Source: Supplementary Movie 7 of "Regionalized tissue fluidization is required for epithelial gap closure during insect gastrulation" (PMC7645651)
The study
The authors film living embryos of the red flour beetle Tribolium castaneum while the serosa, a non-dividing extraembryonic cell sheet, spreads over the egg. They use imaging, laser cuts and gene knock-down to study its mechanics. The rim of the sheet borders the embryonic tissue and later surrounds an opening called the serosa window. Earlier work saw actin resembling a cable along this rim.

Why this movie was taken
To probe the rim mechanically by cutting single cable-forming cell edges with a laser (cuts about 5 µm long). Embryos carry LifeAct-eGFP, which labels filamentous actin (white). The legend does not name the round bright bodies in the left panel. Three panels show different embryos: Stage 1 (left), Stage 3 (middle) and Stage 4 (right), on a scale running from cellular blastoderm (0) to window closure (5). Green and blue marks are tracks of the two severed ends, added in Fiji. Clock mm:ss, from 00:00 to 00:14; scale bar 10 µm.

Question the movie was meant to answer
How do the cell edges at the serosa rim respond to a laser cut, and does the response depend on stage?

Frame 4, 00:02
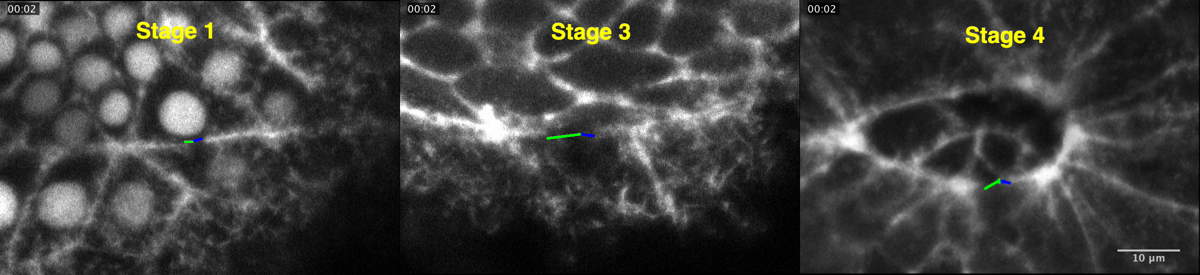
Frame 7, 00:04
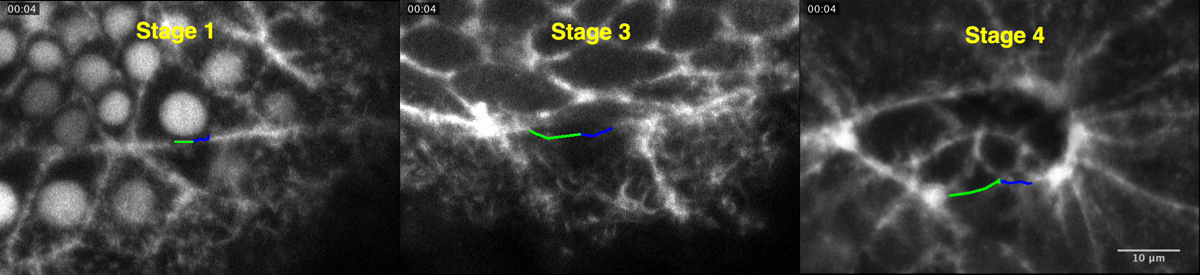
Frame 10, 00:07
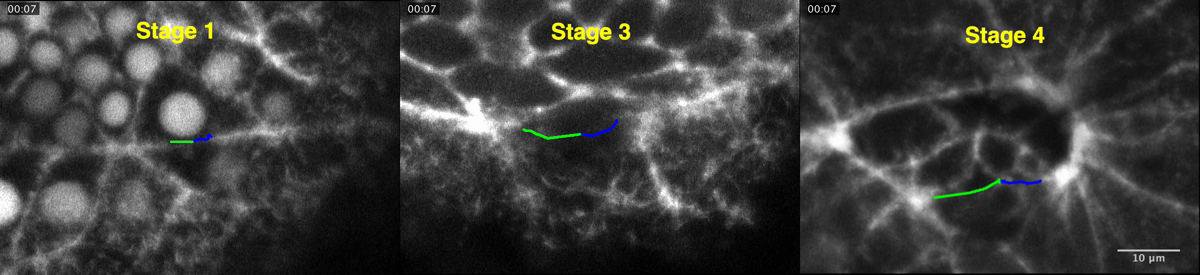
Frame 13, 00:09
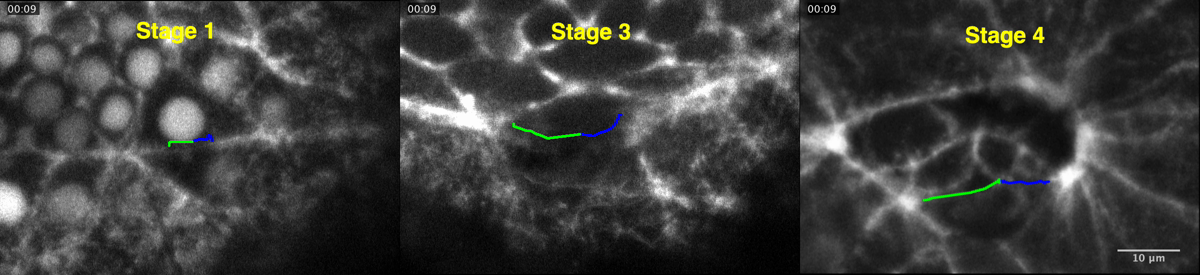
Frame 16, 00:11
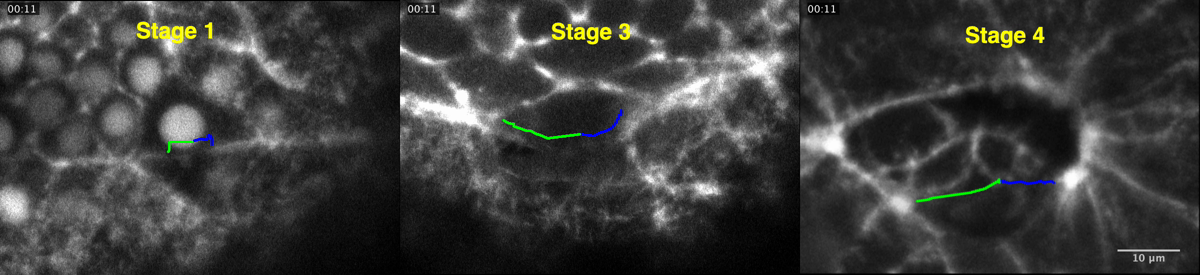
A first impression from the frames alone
A rounded, sharply bounded dark patch grows in the serosa beside the severed rim. The frames show serosal actin signal falling next to the cut as the rim parts. The patch widens as the retracting knot moves away and gains a smooth, arc-shaped outer boundary by about frame 10, which then stays nearly in place while the opening widens along the rim. Bleaching by the pulse should appear at once and not keep growing. I infer three options: the cortex of one rim cell tears or thins out to its far cell border, the sheet itself opens and exposes deeper tissue, or the cut cell swells or sinks out of focus. If the boundary is a cell border, the cut emptied one serosa cell's cortex and the tension was partly held by that cell's cortical sheet, not only by a cable.

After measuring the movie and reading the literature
Laser cut opens a rounded dark wound
In one beetle embryo, after one cell edge at the closing rim of its outer cell sheet was cut by laser, a dark, round-bottomed patch spread into the sheet within seconds as the neighbouring cell border was pulled away, which looks like a small wound but could not be shown to be a true hole.

What cannot be told comes first: the movie has no depth data, membrane label or bleaching control, so whether the dark patch is a hole, a thinned cell or a sunken cell is untested. What is seen comes from one cut in one Stage 4 embryo.

The rim of the serosa window is under tension, and the authors cut single rim edges to measure how fast the ends part. In the Stage 4 embryo, the sheet beside the cut darkens in a rounded patch. This is real: brightness holds at 63-64 before the cut, falls to 37 within three frames and to 23 by the end, while serosa on both sides holds or brightens. The dark area grows from 18 to 119 µm² between frames 5 and 20. Its lower arc is there by frame 5-6 and drifts less than 1 µm. Part of the dimming is immediate; the later growth is mainly leftward.

That growth follows tissue. The cut cell's left border, tracked at two points, retreats 8-10 µm and forms the patch's left edge. Followed back in time, the arc shrinks to about 5 µm wide, close to the width of the cut cell. A second-row border comes to abut it. So I favour a small wound limited by the cut cell's own borders, at about 65%.

Three results go against a firm version. No clear border is visible where the arc lay before the cut. The pattern inside seemed to be replaced (correlation 0.17), but allowing for displacement raises the match to 0.71, against 0.88-0.94 in unbroken regions, so a displaced, deformed layer remains possible. Motion inside the patch gave conflicting answers.

Darkening beside the cut occurs in 3 of 3 embryos: strongly in Stage 3, which later partly refills, and weakly in Stage 1, where focus drifts. The clean arc occurs in 1 of 3. No other supplementary movie contains cuts.

The paper does not describe the patch. Fig. 4e shows a widening dark gap, Fig. 4d only the state before the cut, Fig. 3 dark gaps after larger cuts, and in the review file the authors say early ablation creates a wound. Holes in single cells are known from natural rupture of the Tribolium amnion. What remains new is the shape and limit of this one gap.

The first reader's observation stands with a timing correction. A tear is favoured and bleaching as the main cause is unlikely. The claim that the cell's cortical sheet carried part of the tension was not tested by anything here. The clock (0.74 s per frame) also disagrees with the 1.6 s in Methods.

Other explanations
1. Cut cell sinks or swells out of focus (about 20%): Methods give three planes 1-2 µm apart with the cut in the middle plane, and Fig. 4d is captioned as maximum projections, but whether Movie 7 is projected is not stated. Window embryo cells stay sharp and move only a few px, which argues against whole-field focus change only. The 0.71 shifted correlation keeps this alive.
2. Photobleaching by the pulse as main cause (under 5%): can explain part of the instant drop, but not dark area growing more than sixfold (18 to 119 µm²) over about 11 s, an extent of about 22 µm from a cut of about 5 µm, or an edge that follows a tracked border. No bleaching control exists in the movie.
3. Cavitation bubble (about 3%): should appear at once and shrink; this grows and has faint structure inside (inference).
4. Display, overlay or splicing artefact (under 2%): coloured tracks were excluded in later motion tests, other regions are stable, no repeated frames.
5. Thinned but continuous cortex of the cut cell: not separable from an opening here; counted inside the best class (about 30%).

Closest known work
Nearest: PMC7645651 (source, opened): same cuts, widening dark gap plotted, wound acknowledged in review. Left as new: only the shape of the gap, its arc-like limit, and its tie to a tracked cell border, in one embryo. PMC4786423 (opened at passages): natural rupture of the later Tribolium amnion starts by cells separating and in some cases by a hole inside a single cell with thin remnants (three specimens followed); a similar opening of a thin extraembryonic cell, but natural, later and in another tissue. PMC10366990 (opened at passages): laser recoil protocol in Drosophila; weak pulses only bleach, excess power gives permanent deformation. PMC6047830 (opened at passages): presumptive amnion folds over the embryo while the serosa spreads, so amnion is a plausible exposed layer. PMC9102720 (opened at passages): nothing on such gaps. PMC6424563 (abstract only): medial-apical actomyosin affects junction recoil in Xenopus, the same caution as the reader's last inference. PMC3629559 (abstract only): laser wounds in Drosophila epidermis.

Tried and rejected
Pattern loss as proof of a replaced layer: weakened when displacement was allowed (0.17-0.24 to 0.71). Interior texture as proof of static deeper tissue: first tracks still, denser tracks stretching, border-free tracks inconclusive, so not used. Visible border at the arc's earlier place: only a weak broad rise. Threshold 40 for area leaks from frame 10. Stage 1 as a clean comparison: focus drift. Literature searches for a dark cell-shaped gap after cable cuts found none beyond the source; they match titles and abstracts only.

